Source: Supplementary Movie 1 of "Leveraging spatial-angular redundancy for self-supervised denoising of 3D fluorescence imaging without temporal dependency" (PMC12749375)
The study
The authors develop LF-denoising, a self-supervised network that removes photon noise from light field microscopy images using spatial and angular information within a single time point, and compare it with other denoising methods in several live animals.

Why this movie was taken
It is the test on a fast-moving sample. The beating heart of an anaesthetised, agarose-mounted Tg(flk:EGFP; gata1:DsRed) zebrafish larva, 4 days postfertilization, was filmed by light field microscopy at low excitation, 50 volumes per second. Magenta: red blood cells (DsRed). Green: vessels (EGFP). All images are 3D reconstructions shown as maximum intensity projections from two directions (0° and 70°), with axes drawn. Early frames show one pair of views, divided by a diagonal line between Raw and a named method (DeepCAD-RT in the first frame); the last frames show five pairs side by side: Raw, LF-denoising, DeepCAD, DeepSemi and SRDTrans. Time is printed; playback label changes from ×20 to ×10. Scale bar 50 µm early, 75 µm in the five-panel layout.

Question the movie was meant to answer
How do moving blood cells and vessels in the beating heart appear in the raw recording and after each denoising method, and do the methods differ?

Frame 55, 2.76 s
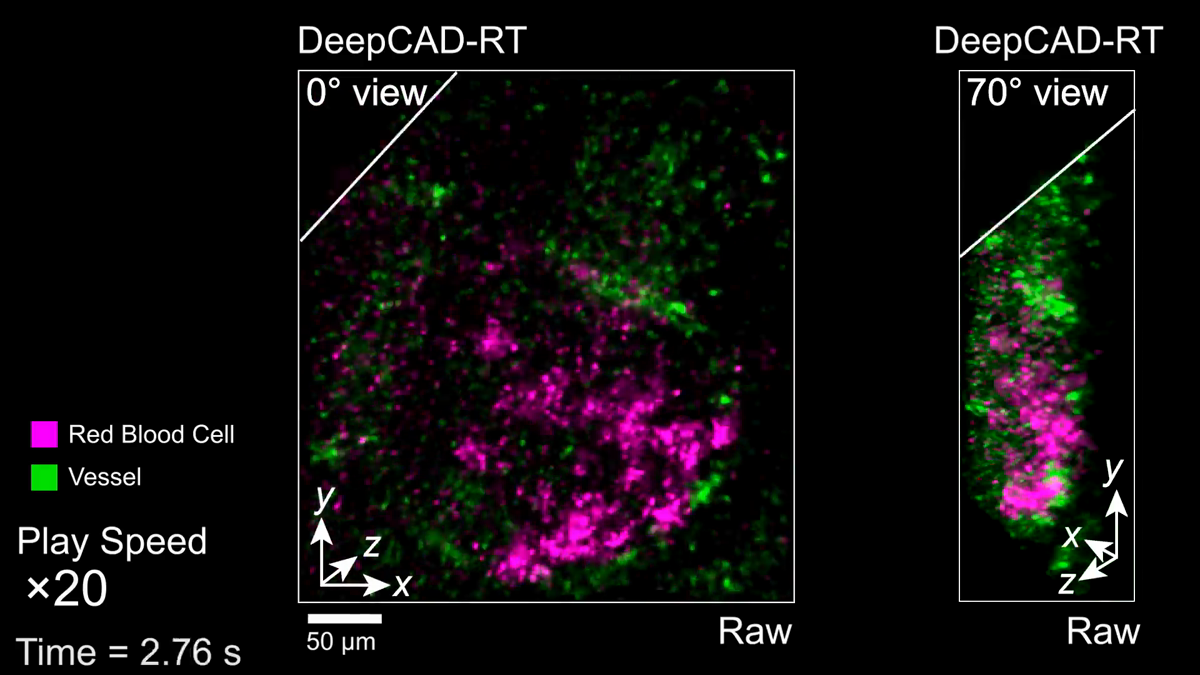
The heart of a 4-day zebrafish larva is a two-chambered pump: blood enters the atrium, passes a valve into the ventricle and leaves through the outflow tract. Muscle, unlabelled here, does the squeezing. flk:EGFP marks the endothelium, including the endocardium that lines the chambers, and gata1:DsRed marks the red blood cells they drive, so wall and cargo can be followed together. Larval hearts of this age typically beat two to three times a second, so 50 volumes per second gives roughly 20 samples per beat. Blood cells can still shift markedly between volumes, which is why denoising that borrows from neighbouring time points may misplace or blur them.

At this instant the red cells fill a rounded space well over 100 µm across, packed most densely along its lower, outer curve, where short stretches of endothelium border them. This looks like a blood-filled chamber, probably the ventricle, but one frame cannot settle chamber or beat phase. The clumps are wider than one red cell, so they are probably groups; the gaps may be plasma or inward folds of wall. Nearly all of this view is raw, and few photons break the continuous endocardium into specks, so its gaps are not holes in the lining.

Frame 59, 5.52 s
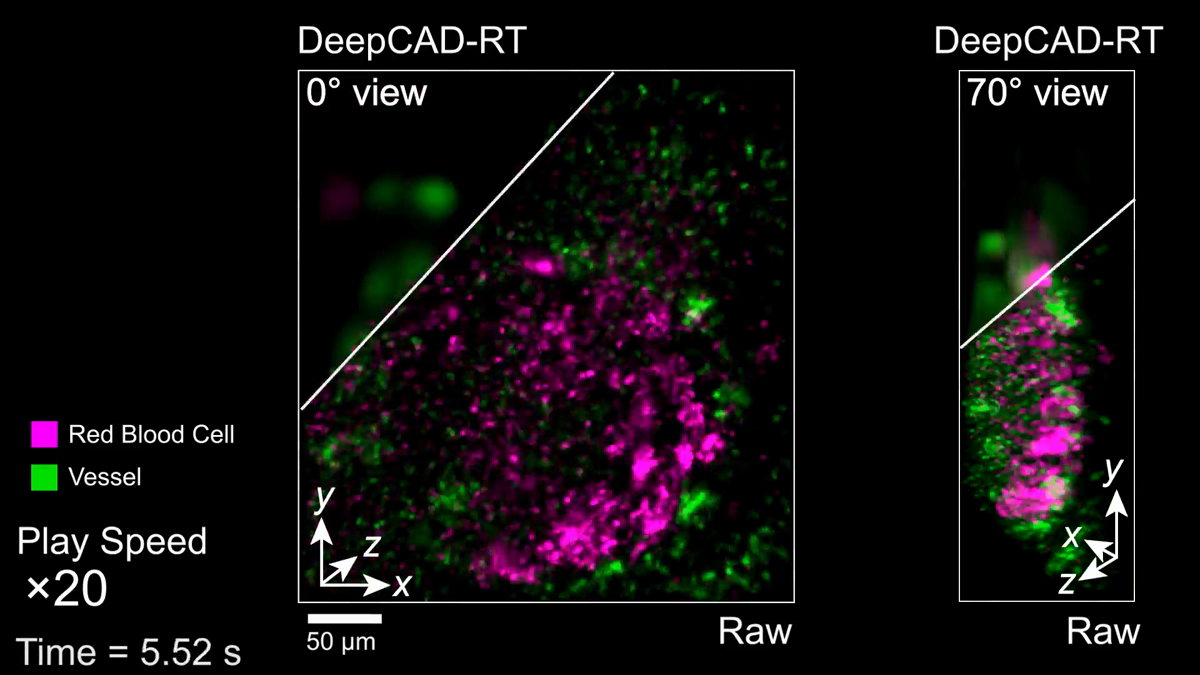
The heart has been caught at a later phase of its cycle. Red-cell clumps and endothelial patches can still be recognised in the volume between the two views, so both probably belong to one beat, and the printed 2.8 s is then far too long to be read literally. Earlier, a slanting band of endothelium capped the blood pool on the side away from the dense outer curve. Now that band has broken up, red cells reach into its former position, and a compact endothelial patch sits at the pool's upper outer edge. The patch on the lower outer curve has barely moved, so one side of the chamber shifts while the other stays nearly put. The moving band could be endocardium near a valve or chamber base, which contracting muscle pulls each beat, but no valve leaflet is resolved.

Red cells still crowd the outer curve, now as a looser arc around cell-poor gaps, so blood has been redistributed.

DeepCAD-RT turns endothelium into smooth blobs tens of micrometres wide. One matches an earlier raw cluster, so it is probably real structure blurred by borrowing from neighbouring time points.

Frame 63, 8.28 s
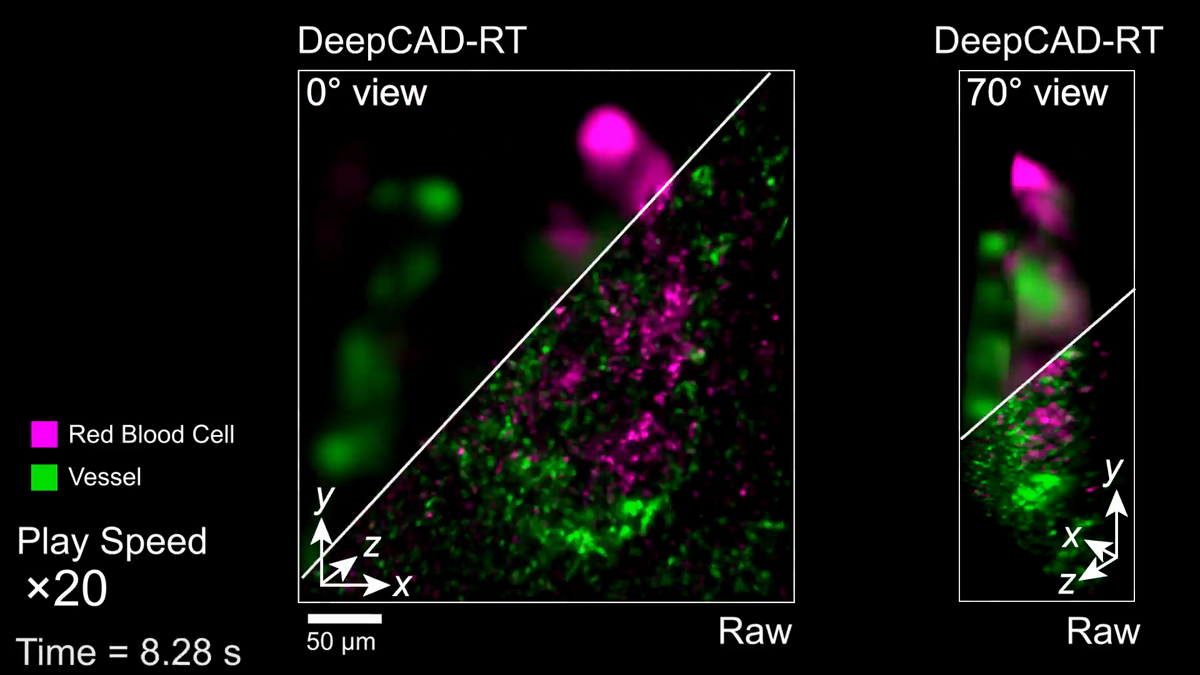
The chamber is probably caught in or near systole: it holds far fewer red cells, and its wall has moved inward. At 5.52 s red cells packed the lower outer curve; now endothelium gathers there as a dense arc, and the remaining red cells lie tens of micrometres further in, in a narrow, broken strip. Contracting muscle would both expel blood and crowd the endocardium like this. The lower outer curve, which I called nearly still, therefore moves too.

Beyond the chamber's upper end, red cells now fill a bright, elongated pocket where almost none lay at 5.52 s. Blood leaving through the outflow tract could explain this, which would favour the ventricle; an atrium emptying into its neighbour remains possible, and DeepCAD-RT exaggerates the pocket's width.

The endothelial chain on the opposite side keeps its position, and the oblique view sets it apart from the blood in depth. It is probably a stationary vessel outside the beating wall, although temporal averaging could also hide its motion.

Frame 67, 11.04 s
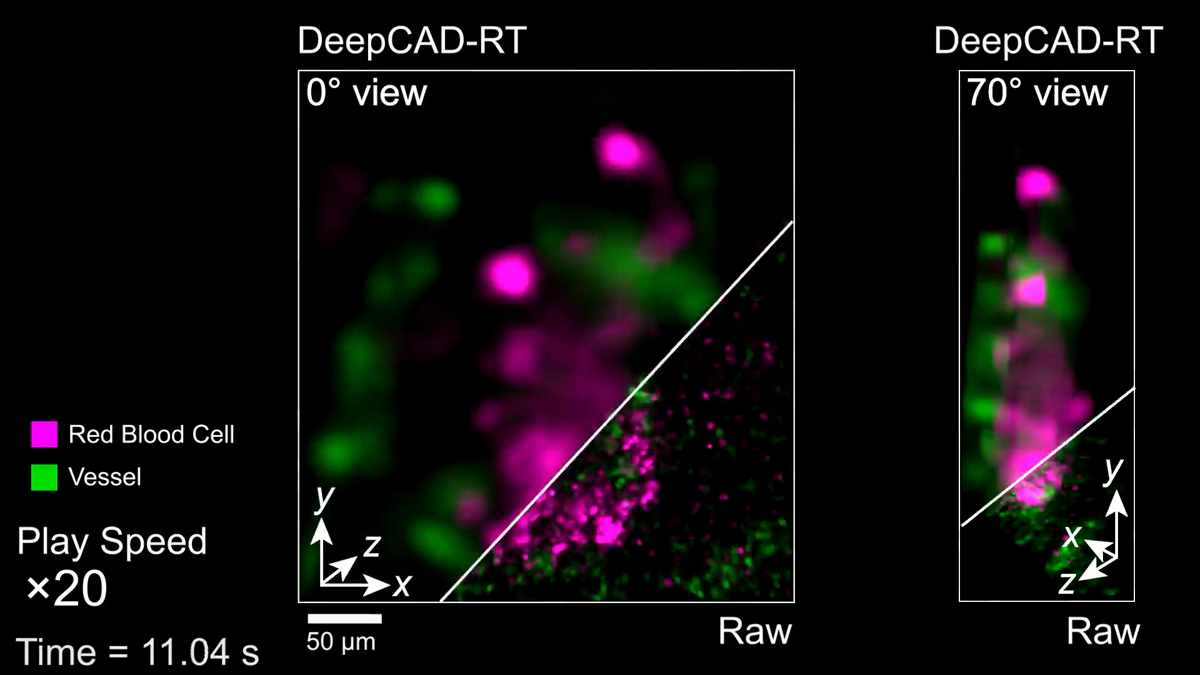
The chamber is refilling, probably in early diastole. It first emptied further after 8.28 s, with endothelium drawn inward off the lower outer curve and few red cells left beside it. Now red cells pack the lower region again and only scattered endothelium lies beside them, as expected if relaxing muscle let the wall spread around incoming blood. The steps follow one another smoothly, so emptying and refilling probably belong to a single beat.

The pocket beyond the chamber's upper end has changed the opposite way, shrinking to a small knot joined to the chamber by a thin, curved stream of red cells. Full when the chamber is empty and smaller when it is full, it behaves like an outflow segment of a ventricle, although a ventricle fed by an atrium would alternate in the same way. Red cells have also collected in a compact cluster at the pool's upper inner edge, absent at 8.28 s. This could be the inlet side, but no valve is visible.

The opposite endothelial chain looks fixed, but DeepCAD-RT averages over time and could hide a sway of several micrometres, so its stillness is not established. DeepCAD-RT also merges the cells into haze, so individual paths cannot be followed.

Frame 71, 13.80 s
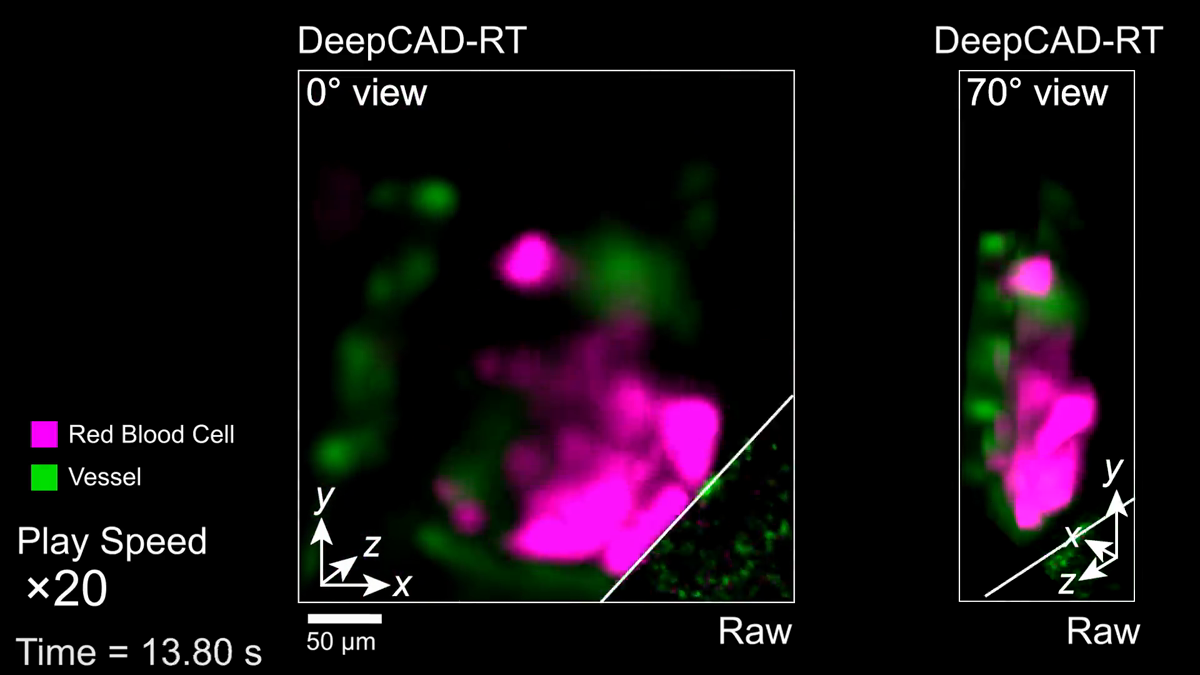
The chamber is caught closer to full filling, probably in diastole. Red cells now extend roughly 40 µm further past the outer edge they reached at 11.04 s, where the raw data showed only scattered specks. Part of the extra brightness and solidity comes from DeepCAD-RT replacing raw data there. The knot and thin stream beyond the upper end have vanished, as expected if the outflow segment empties between ejections, or if a downstream ventricle has contracted. Since 11.04 s lay between the emptiest moment and this one, filling has taken only part of a single beat.

The blood forms lobes split by narrow cell-poor clefts. Zebrafish ventricles form muscular ridges, or trabeculae, by this age, so the clefts may be such ridges, though DeepCAD-RT fusing separate cells into lobes, or uneven packing, could look the same. A thin endothelial rim follows the lower curve. The upper endothelium appears as a rounder patch, but DeepCAD-RT rounds fine endothelium, so this cannot be read as a change of wall shape. The upper inner red-cell cluster persists, shifted only slightly, so blood may collect there during filling, compatible with an inlet.

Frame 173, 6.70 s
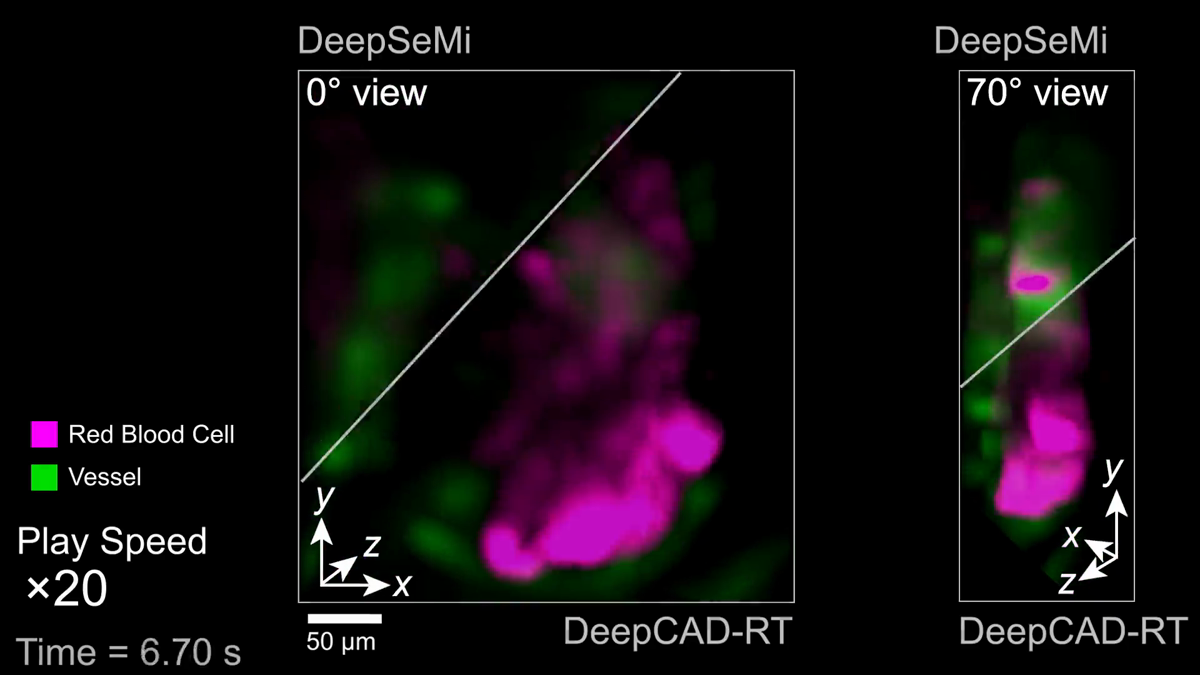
Over this interval the heart completed six further emptying cycles at an even pace, and the pocket loaded each time the chamber emptied. The clock has now restarted, and the red-cell arrangement matches what was seen at 6.70 s before, so this is the same recording replayed rather than later physiology. The chamber is in early ejection: red cells still crowd the lower outer curve, but a broken column of them now reaches beyond the upper endothelial band, toward the pocket that is filled at 8.28 s. The dense blood has drawn slightly inward, leaving endothelium outside it, as contracting muscle would cause. The scene is still fading in, so dimmer cells do not mean fewer cells.

The pocket stays full when the chamber is emptiest, then fades as the chamber refills. An elastic outflow tract would do this, but so would an atrium emptying into the ventricle, so my outflow reading is less secure.

One beat takes about 11 s of printed time, far too slow for this heart, so the clock must be stretched.

DeepCAD-RT keeps the opposite endothelial chain fixed and DeepSeMi smears it, so neither can tell whether it moves with the beat.

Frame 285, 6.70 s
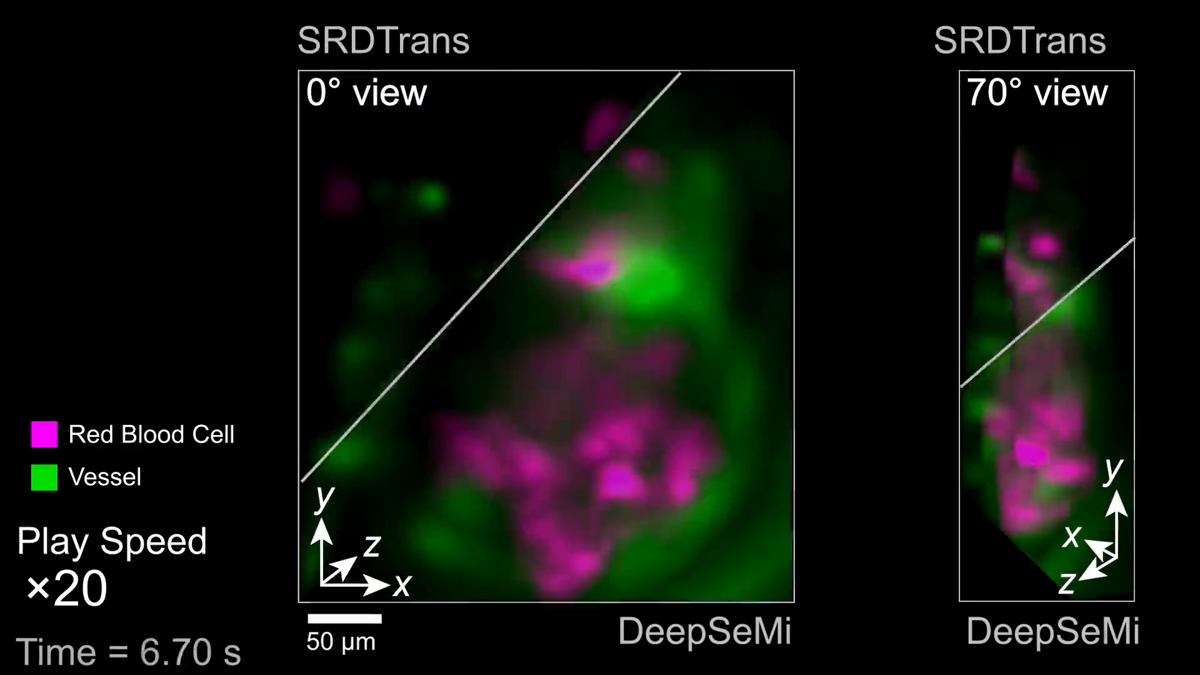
The heart is at the same moment of early ejection seen at 6.70 s in the previous pass, because the recording has been replayed with another method. DeepCAD-RT, in agreement with the raw data at that time, put red cells along the lower outer curve with a column heading for the pocket. DeepSeMi instead shows lobes throughout the lower chamber, plus a cluster beside the upper endothelial patch. The different blood distribution therefore comes from the method and is not a second physiological state.

The same caution applies to the interval. At 69.04 s DeepSeMi showed endothelium filling the chamber's middle and only a thin crescent of blood, as in systole, yet DeepCAD-RT had shown a blood-filled chamber at that printed time. DeepSeMi is thus not only blurred but displaced in beat phase, so emptying and filling cannot be timed from it. The cycle itself, about 11 s of printed time per beat, gives no sign of a lasting change in chamber size or position.

DeepSeMi gives the outer endothelium a broad, steady arc, most likely wall motion averaged over time. SRDTrans dims the opposite chain to dots in nearly the same places.

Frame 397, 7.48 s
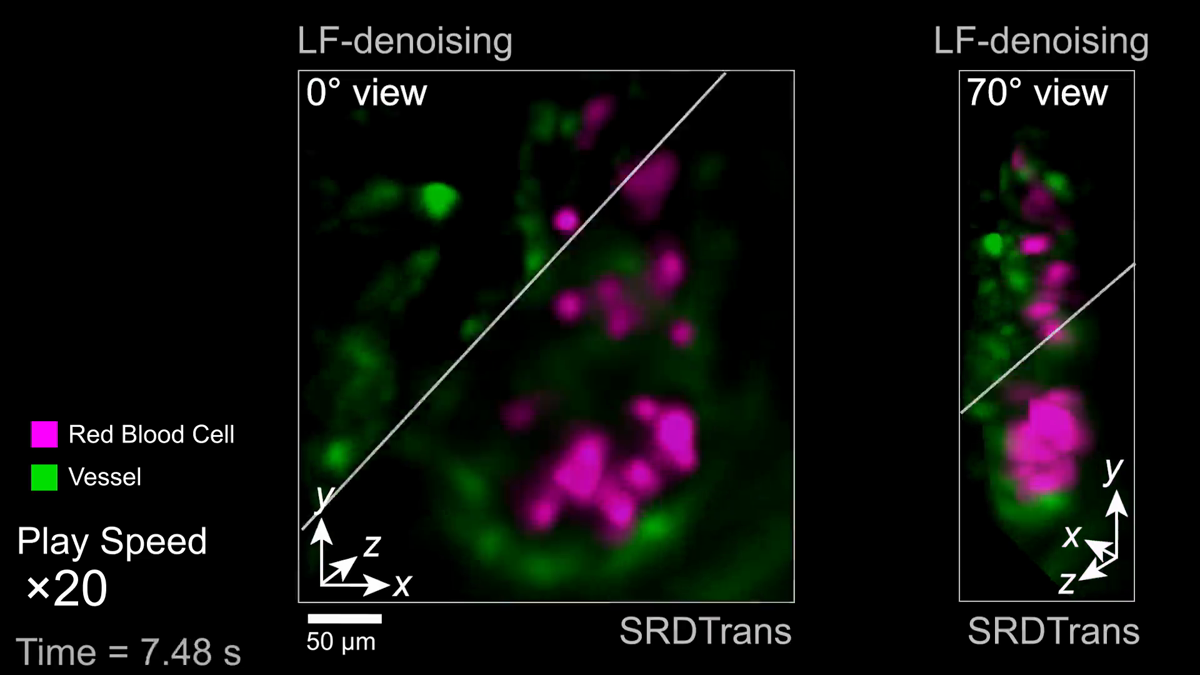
The heart keeps cycling between the same full and empty states, with no lasting change in its rhythm or size. Here the chamber is part-way through emptying: red cells form a compact mass about 100 µm across, drawn in from a thin endothelial rim, and loose groups trail through the upper passage to the pocket beyond.

Over the interval the two regions alternated through about seven beats. When the chamber emptied and endothelium crowded its middle, red cells packed the pocket; when the chamber refilled, the upper endothelium closed into a funnel and then a band. Cells passed from chamber to pocket over successive volumes, so blood leaves by this passage. A pocket wall that narrows as the chamber fills would suit a ventricle contracting while its atrium refills, but also an elastic outflow tract recoiling, so I would weigh the two about equally.

LF-denoising, which borrows nothing from other time points, resolves a fine endothelial strip beside the passage, probably its wall. The opposite chain is not truly still: where DeepCAD-RT held its bright node fixed, SRDTrans shows it swaying by roughly 10 µm each beat, toward the chamber as the chamber empties. The vessel is probably outside the pumping wall but pulled by the shrinking heart or the tissue around it.

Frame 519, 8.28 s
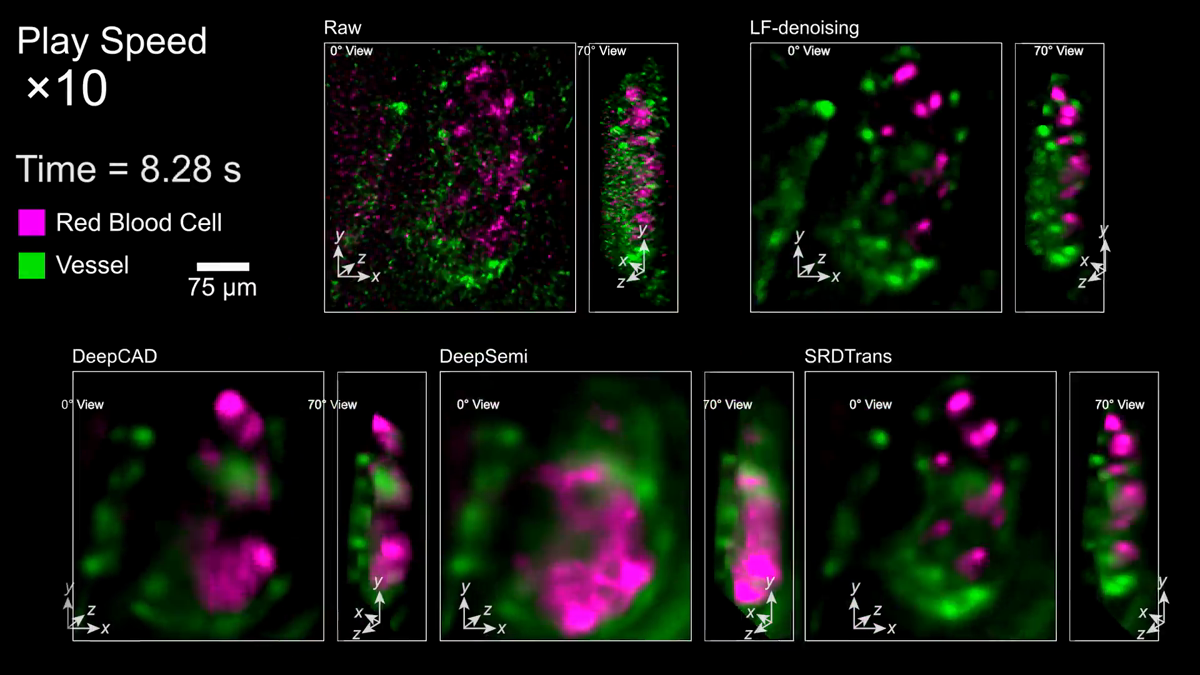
The chamber has been caught nearly empty, with its wall drawn in. At 7.48 s red cells formed a compact lower mass; now only a few spots, single cells or small groups, line its outer side, several more sit in the pocket beyond, and endothelium crowds the lower chamber. Contracting muscle would expel blood and gather the endocardium this way. The interval repeated about six more beats, so the heart's underlying state has not changed.

The raw data support this emptiness, and LF-denoising and SRDTrans place the remaining cells similarly. DeepCAD and especially DeepSemi still show a blood-filled chamber, which would be mistaken for diastole; they probably carry blood over from neighbouring time points.

At both 7.48 s and 8.28 s the cell arrangement matches what I saw earlier at those times, as expected of a replay, so this emptying is not independent confirmation. LF-denoising joins the opposite endothelial chain into a nearly continuous strand, consistent with a vessel beside the heart.

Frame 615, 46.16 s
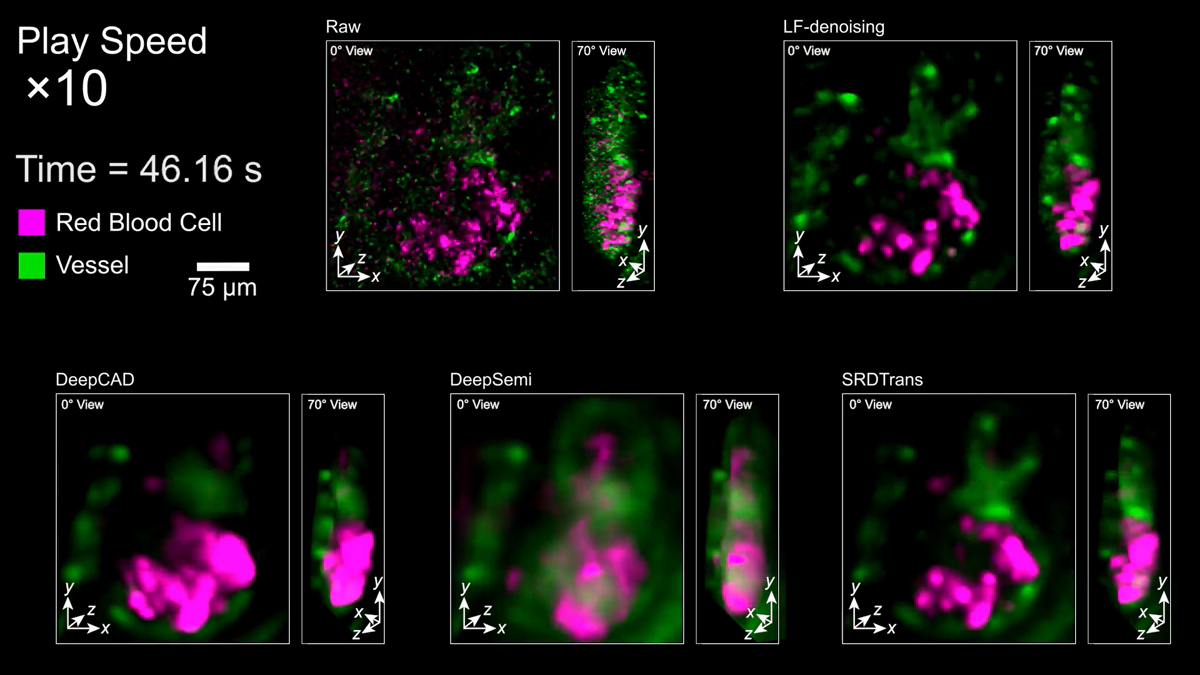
The heart still swings between the same full and empty states, so its pumping has not visibly weakened. The chamber is now full: red cells line its lower and outer curve, the pocket is nearly empty, and the upper endothelium is drawn into a Y-shaped funnel, probably a closed or narrowed passage.

The last cycle shows how it got here. Cells streamed into the pocket as the chamber emptied, then new cells appeared along its inner side while the pocket was still occupied. This argues against refilling by backflow from the pocket and suggests a separate inlet. It fits either a ventricle with its outflow or an atrium feeding a ventricle. The whole view holds far fewer red cells when the chamber is emptiest than when it is full, so many have probably left through the pocket by then, which favours outflow, unless they lie too deep or too crowded to register.

Cell groups persist between successive volumes, so these are successive samples of one beat, about eleven displayed volumes long. That is about 11 s on the printed clock, which is therefore stretched.

LF-denoising and SRDTrans keep the funnel's branches. DeepCAD rounds them into a blob, and DeepSemi leaves blood in the passage, probably from other beat phases.

